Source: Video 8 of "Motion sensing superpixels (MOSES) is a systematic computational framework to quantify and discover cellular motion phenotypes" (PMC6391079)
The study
The authors develop software that divides a time-lapse video into small image regions (superpixels), follows each by optical flow, and links neighbours into a mesh to measure single-cell and collective motion. They test it on their own co-cultures and on published movies.

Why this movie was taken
It reanalyses a published wound-healing assay (Supp. Movie 19 of Malinverno et al., 2017) of MCF-10A human epithelial monolayers. Top row: control cells (MCF10A-Ctrl); bottom row: cells expressing RAB5A from a doxycycline-inducible construct (MCF10A-RAB5A). Left: greyscale video (imaging mode not stated). Middle: the same video with superpixel tracks drawn in red. Right: superpixels as dots, coloured by automatic cluster. Clustering uses each superpixel's mesh strain curve, i.e. how its distances to neighbours change from the start. Colours are arbitrary and do not match between rows; they are not fluorescent markers. The printed clock runs from 00:00 to 23:55 h. Scale bar 100 µm.

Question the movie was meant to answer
How do control and RAB5A-expressing sheets move in this assay, and what groups of motion does unsupervised clustering of the tracks pick out in each?

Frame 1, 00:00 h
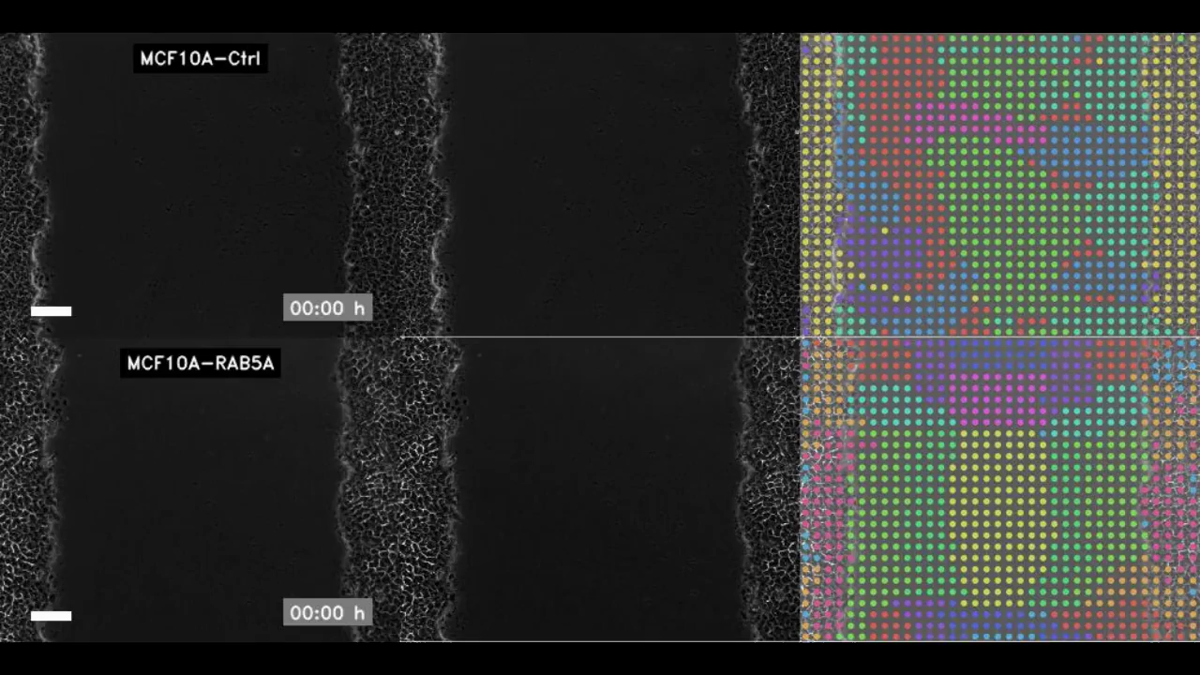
Two MCF-10A sheets, control above and RAB5A-expressing below, face an empty gap roughly 700 µm wide. These mammary epithelial cells are held together by E-cadherin junctions coupled to actomyosin. When a sheet gains a free edge, border cells typically extend Rac- and Arp2/3-driven lamellipodia and pull on the substrate, and the junctions pass that tension to the rows behind, so the sheet advances as a unit. In dense monolayers, crowding and mature contacts can jam this motion. RAB5A is a GTPase of early endosomes. Malinverno and colleagues found that raising it speeds endocytosis and junction remodelling, promotes protrusions and restores coordinated flow in jammed sheets. The comparison asks whether that changes how cells close a gap.

For now both sheets are confluent, with small, polygonal, tightly packed cells right up to the border. The margins are gently scalloped, without obvious leader cells or fingers, and no cells are visible in the gap. RAB5A cell outlines look more contrasted in patches, perhaps from differences in cell height or contacts, though illumination could contribute.

The cluster map already divides even the empty gap because it draws on strain curves from the whole movie. It therefore does not describe cell groups present at this time.

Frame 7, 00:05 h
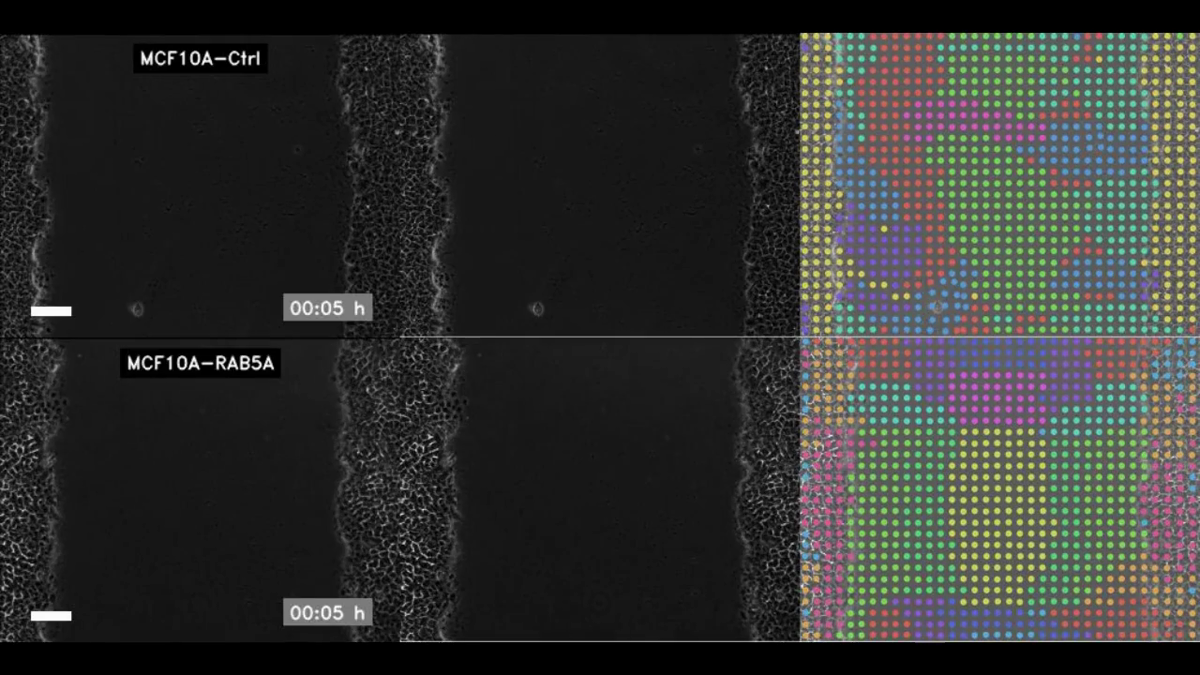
Neither sheet has visibly advanced. The control and RAB5A margins keep the same scallops, and cells behind them keep their neighbours. Epithelial fronts typically advance at most tens of micrometres per hour, so five minutes would shift them by only a few micrometres, about the limit of what can be seen here. This interval therefore cannot yet separate the two conditions.

The one new arrival is a rounded, cell-sized body in the control gap, about 200 µm from the nearest margin. No MCF-10A cell could crawl that far in five minutes, and no trail or protrusion links it to the sheet. It is probably a detached, possibly dying cell or fragment carried in by the medium, rather than a leader cell that escaped the monolayer. One view cannot tell whether it has attached.

The nearby superpixels scatter as it appears, because optical flow reads its arrival as motion. Early strain in that patch therefore does not report sheet migration.

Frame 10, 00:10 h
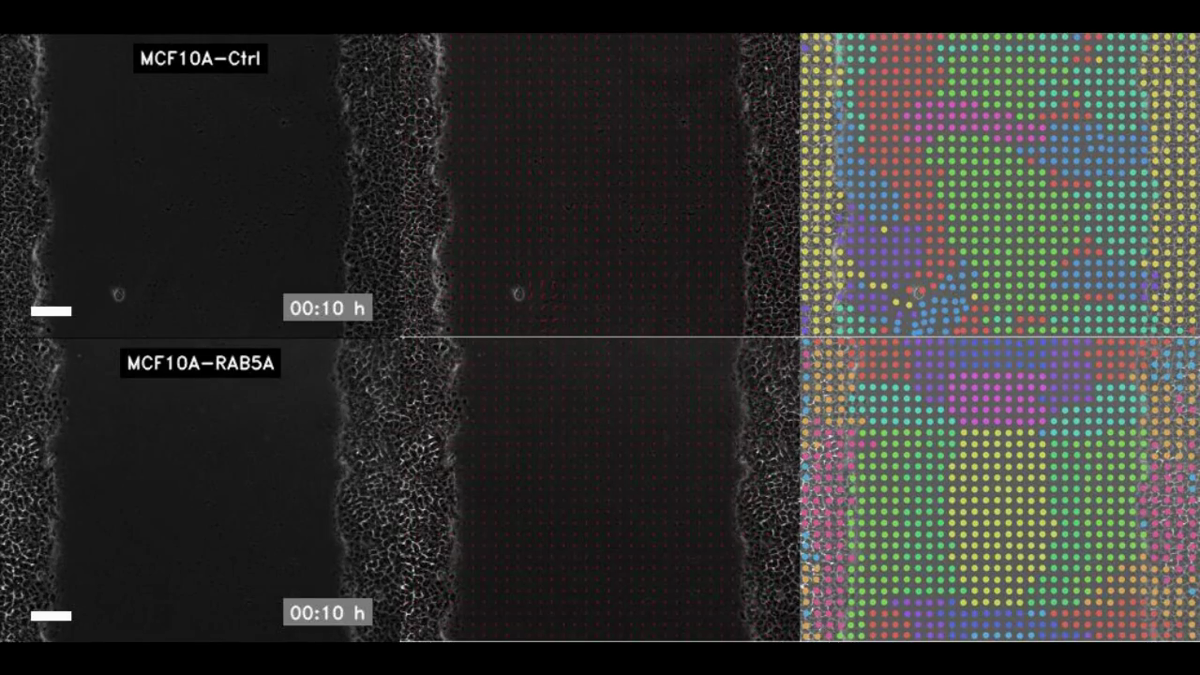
Both sheets still hold their positions: border cells have made no advance that can be resolved, and no lamellipodia or leader cells stand out in either condition. Ten minutes is too short to tell whether RAB5A changes the response. Cells may already be reorganising actin at their free edges, but nothing here shows it.

The rounded body in the control gap has moved about 60 µm in five minutes, toward the nearer margin. That is roughly 700 µm/h, more than ten times a typical epithelial crawling speed. It stays compact, with no visible protrusion, so it is probably a loose cell or fragment that has not attached and is carried by the medium.

Superpixel tracks now appear, very short across sheets and gap alike and most disturbed where the body passed. Over bare substrate they cannot report epithelial motion; the local disturbance reflects this passive drift.

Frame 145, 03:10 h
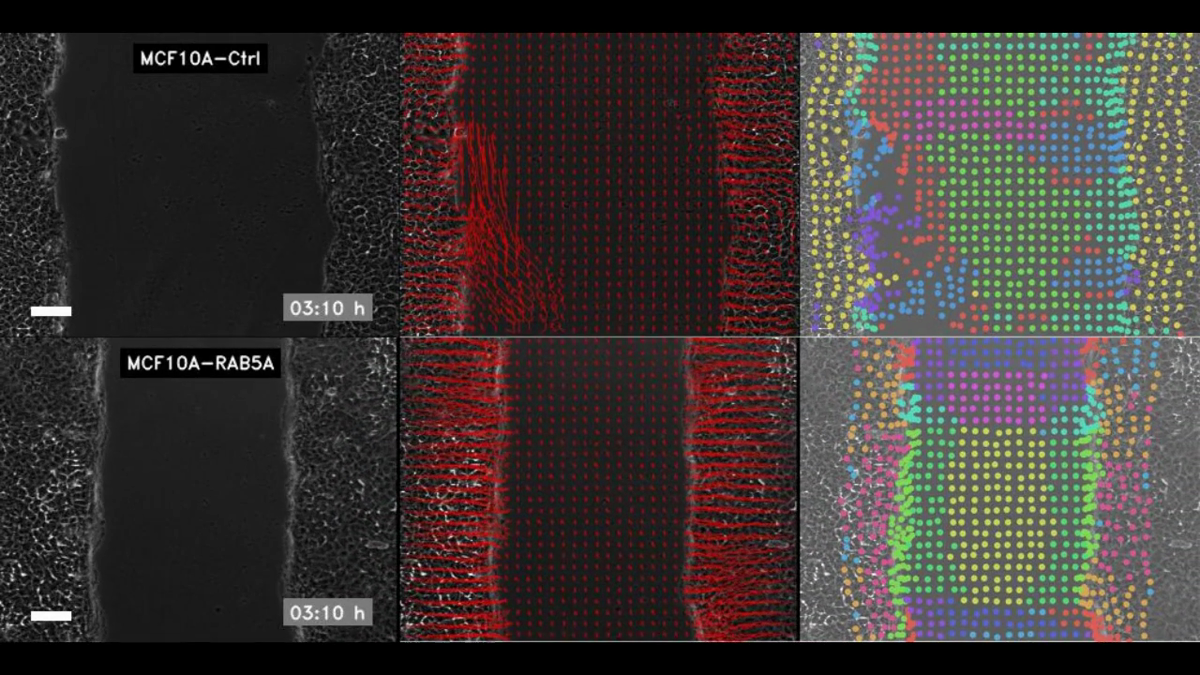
Both sheets are now migrating, and RAB5A cells are closing the gap about twice as fast. Their gap shrinks from roughly 720 to 460 µm in three hours, about 40 µm/h per front, while control's shrinks from about 750 to 640 µm, under 20 µm/h per front. The RAB5A advance is steady, with no long lag, and too early for division to explain.

RAB5A cells move together: their tracks run long and parallel into the gap, and rows at least 100 µm behind the edge follow, while the scalloped margins straighten without fingers. Tension is therefore probably shared across junctions. Faster endocytic turnover of E-cadherin and stronger Rac/Arp2/3 protrusion could explain this, but neither is visible here. Control tracks are shorter.

The loose body lingered, then moved along the control gap to the margin; the long tracks beside it record that movement. Superpixels piled up at the RAB5A edges began over bare substrate and were swept along by the front.

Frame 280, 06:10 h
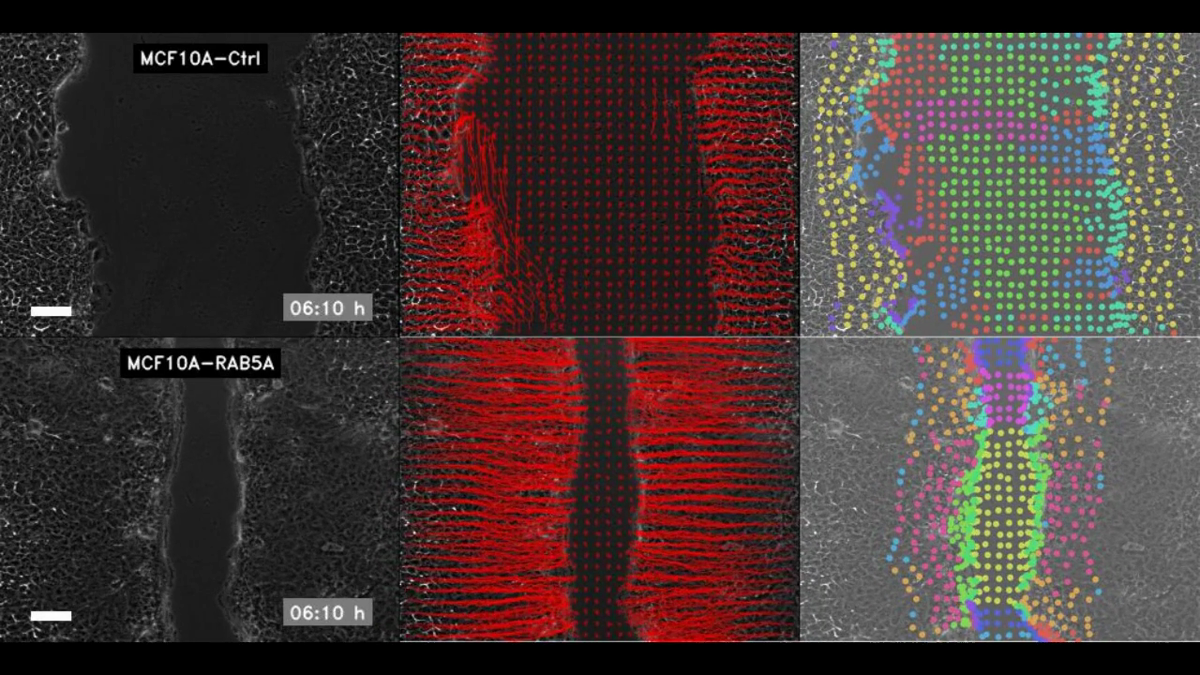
RAB5A cells keep streaming into the gap as a nearly solid block, narrowing it from about 460 to 150 µm, roughly 50 µm/h per front, with no sign of slowing. Rows 250–400 µm behind the edge travel in the same direction at about two-thirds to four-fifths of the front's speed, and new cells enter from beyond the field to fill in behind. The border cells are therefore not simply stretching a static sheet: deep rows migrate too, which fits the unjamming reported for RAB5A (PMC12442610). The bright patchy outlines fade over this interval, perhaps because cells flatten as crowding eases, although a focus change could contribute.

Control cells advance only about 10–15 µm/h per front, and unevenly. The gap is now roughly 470–590 µm wide. One stretch of margin, near where the loose body came to rest, has stalled into a bright-rimmed concave arc while cells on either side move ahead. Local contractility or poor substrate adhesion could hold it back, but neither is visible here.

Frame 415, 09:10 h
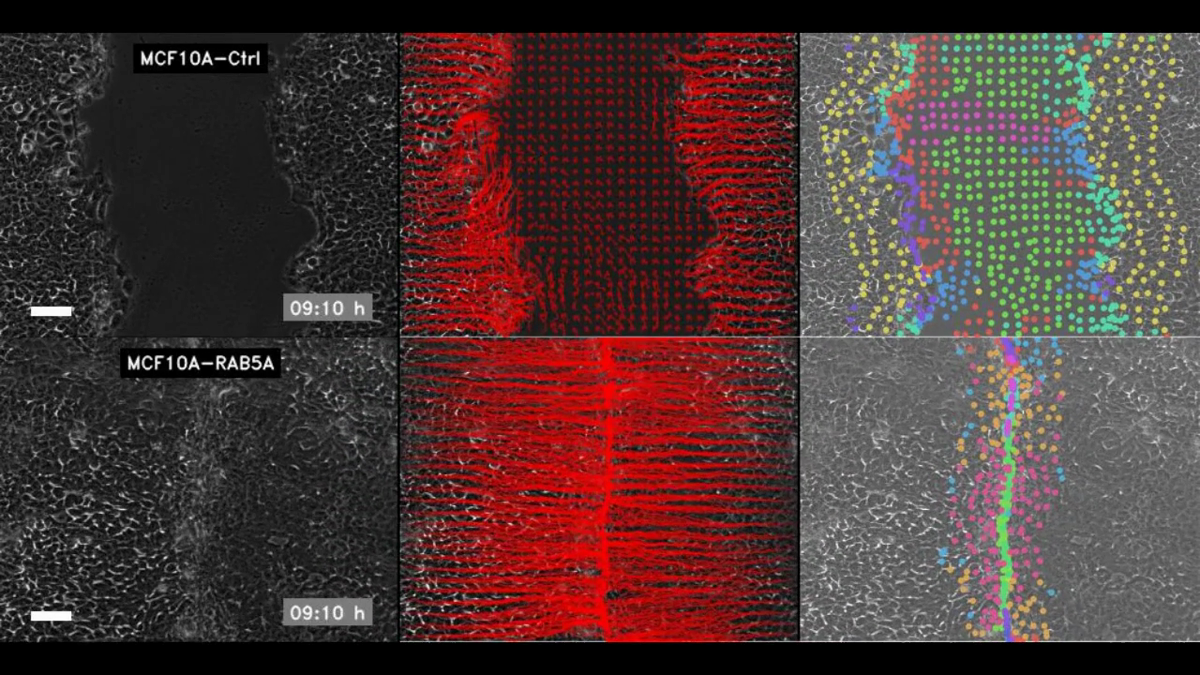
RAB5A cells close the wound. The roughly 150 µm gap narrows at about 50–60 µm/h per front, so the fronts do not slow before contact. They touch first toward the ends of the field by about 07:00–07:10, leaving a lens-shaped opening that shuts by 07:40. The seam then stays put and neither sheet visibly overruns the other, as expected from contact inhibition and new E-cadherin junctions, though neither is directly seen.

Contact does not stop the sheets at once. Cells beside the seam slow to about 10–15 µm/h by 09:10, but rows near the field edges still press in at about 30 µm/h. Arrest therefore starts at the seam and spreads outward, while deep rows pack cells against it. Bright cell outlines return, mainly in one sheet, which fits this recrowding, though focus could contribute. The superpixels collapsed onto the seam include many from former bare substrate, so they mark where the fronts met rather than a distinct cell population.

Control cells still face a gap of about 380–490 µm, advancing about 20 µm/h per front. The stalled arc has resumed moving, so that block was temporary, while a concave stretch on the opposite margin now lags.

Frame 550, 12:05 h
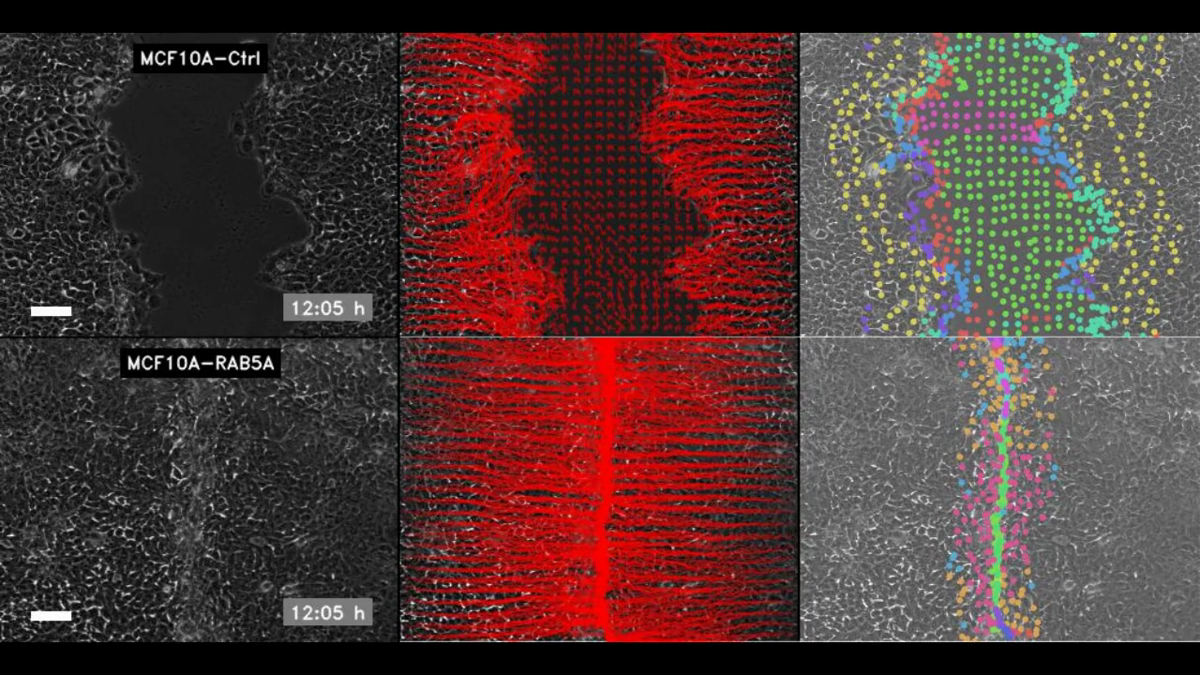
RAB5A cells come to rest over this interval, about four hours after their fronts met. Deep rows first keep pressing toward the seam, at about 30 µm/h near 09:10 and 15–25 µm/h around 10:00–11:00, then at only a few micrometres per hour by 12:05. They bring another 50–70 µm of sheet in from each side, while the seam itself drifts sideways by only about 15 µm. Cells along the seam accordingly form a dense, fine-textured band roughly 100 µm wide that grows slightly more distinct, as expected if arrest spreads outward while cells behind still push in. Recrowding probably stops them, though the restraint itself is not seen. The bright outlines become more even across the wound, although focus could contribute.

Control cells still advance, but the front is becoming more uneven. Most of the gap narrows to about 270–330 µm, at roughly 20–25 µm/h per front, while rows about 250 µm behind move only about half as fast, so the sheet is being stretched. The lagging concave stretch moves barely 10–20 µm while its neighbours push ahead, leaving a bay about 120 µm deep between broad lobes. Cells there are probably held back by weak protrusion, poor adhesion or local tension, and the control front has not evened out this delay so far.

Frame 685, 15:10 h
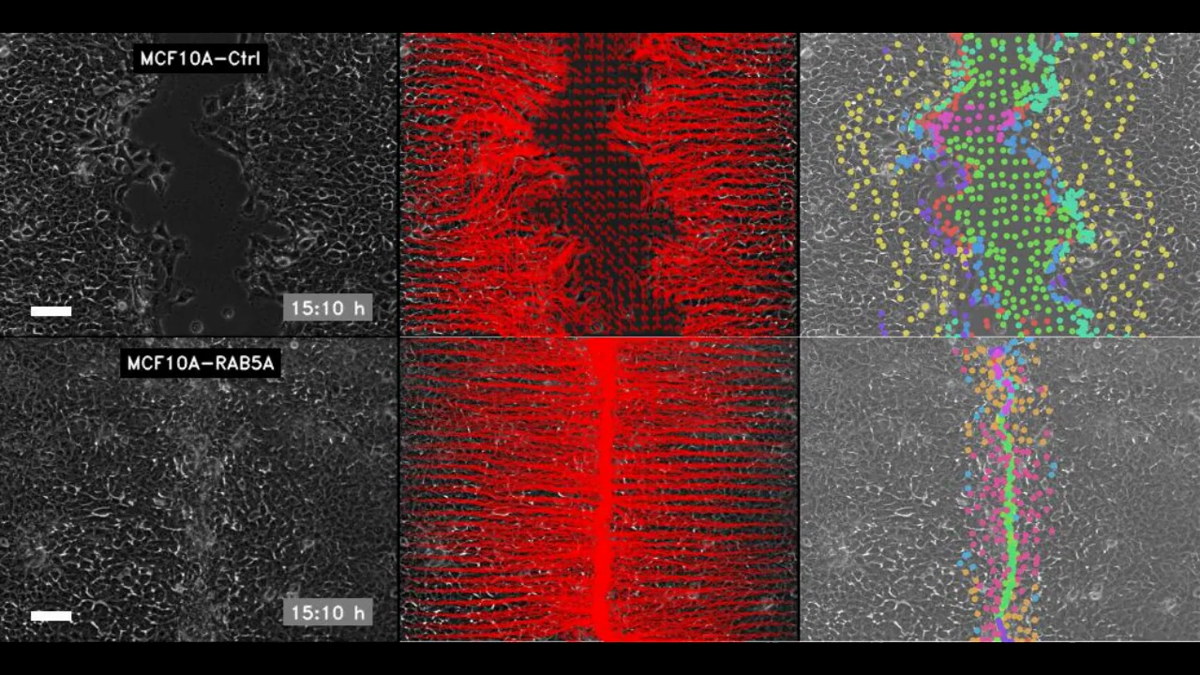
Control cells keep advancing at roughly 20–25 µm/h per front, narrowing most of the gap to about 125–190 µm without the opposing margins meeting. The delayed bay has resumed moving: its deepest point advances about 50 µm and its sides fold in, leaving a narrow cleft, so this delay is evening out. Meanwhile, cells across from it have barely moved while lobes on either side advance, leaving a new rounded pocket. Border cells look irregular and loosely packed there, and around 14:20–14:45 one elongated cell reaches out from the margin further along almost on its own. Tracks in several lobes bend along the edge rather than across the gap. Traction is probably less well aligned between neighbours than in RAB5A cells, though weak local adhesion could also cause the pocket.

RAB5A cells remain nearly arrested. The seam shifts by roughly 20 µm, away from the sheet with brighter outlines, possibly because pressure differs between the sheets. The dense band keeps about the same contrast against its flanks, so the crowding built up after contact has not yet visibly relaxed.

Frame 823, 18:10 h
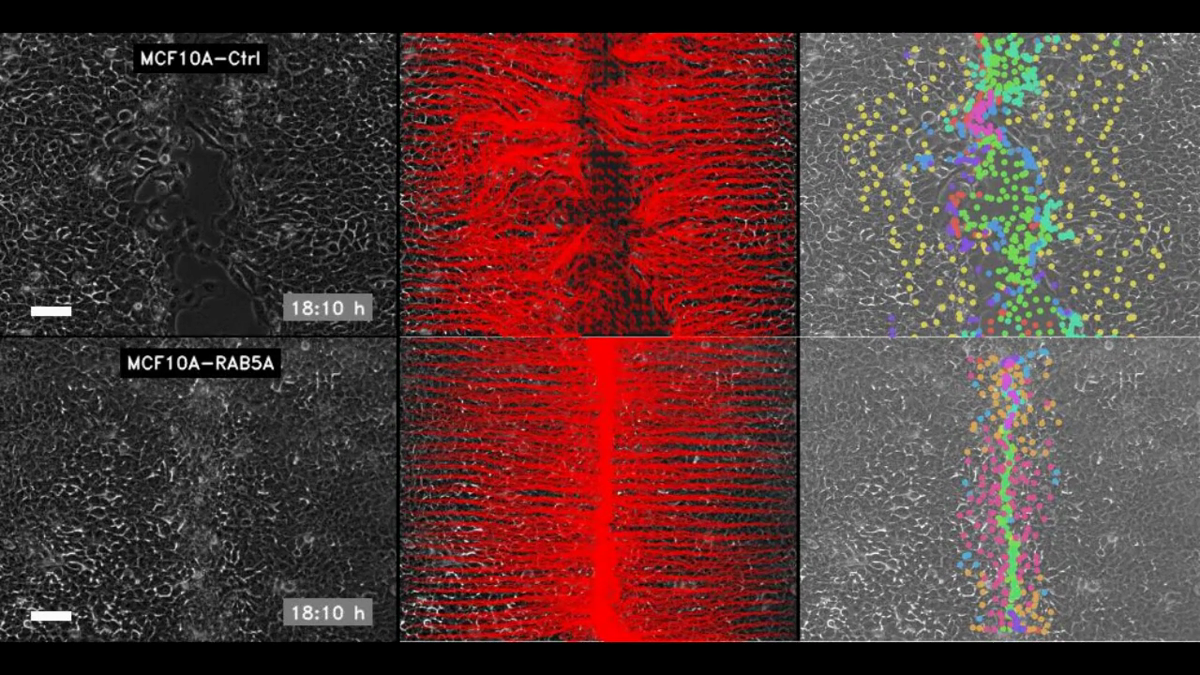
Control fronts begin to meet, about 10 hours after RAB5A fronts did. Border cells of opposing lobes bridge the upper gap by about 16:50, and by about 18:05 a single cell rounds up, spreads and links the margins at a second narrow bridge lower down. Contact at projecting points breaks the wound into separate openings, the middle one still about 100 µm wide. Near the lower edge of the field, the gap lags but narrows from roughly 270 to 200 µm.

The rounded pocket is filling with loose, elongated cells, and the bay opposite has closed, so both delays were local and temporary. One border cell leaves the pocket margin, stands alone in the gap around 15:50–16:05, and rejoins the neighbouring lobe by about 16:20. Cohesion at this edge is therefore weak enough for single cells to come away. Tracks curl and loop behind the pocket while the opposite sheet moves more directly, so border cells there probably pull in differing directions, although uneven adhesion could contribute.

RAB5A cells stay nearly arrested: the seam barely shifts, and its dense band broadens a little without clearly fading.

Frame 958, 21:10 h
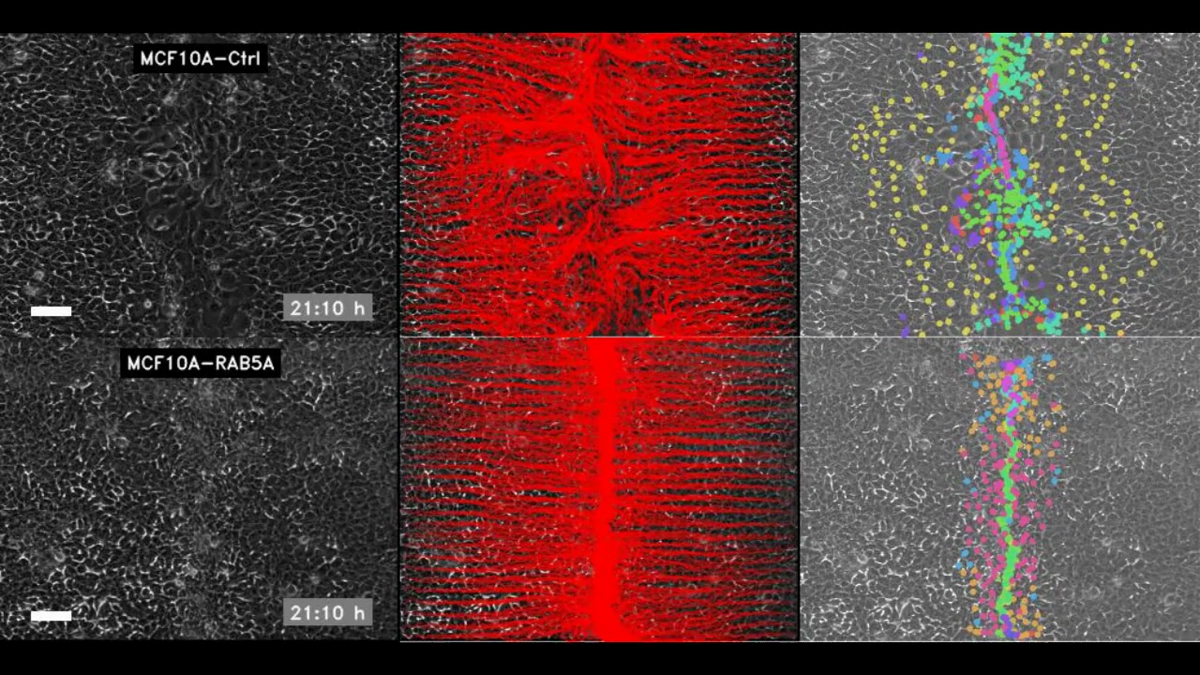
Control cells have now covered nearly all of the wound, over 13 hours after RAB5A cells closed theirs. The remaining openings shrink at different times: the middle one is a rounded hole about 90 µm across at 19:35 h, narrows to a small remnant by 20:25 and is covered by about 20:55. The opening near the lower edge is last. An elongated cell enters it from beyond the field by about 18:45 and spreads between the margins, and only small uncovered patches seem to remain by 21:10 h. Thin cell edges make the exact closing time uncertain.

The control sheets join along a crooked line, with tracks converging from several angles, as expected when uneven lobes enclose separate holes. Cells in the former gap and pocket look larger and more irregular than the packed cells behind. They have probably spread to cover free substrate, whereas RAB5A fronts met with a crowded band. Protrusion and contractile edge tension could both have helped close the holes, but neither is resolved.

RAB5A cells stay nearly arrested, and their dense band is clearly fainter and broader, supporting gradual merging into one continuous sheet.

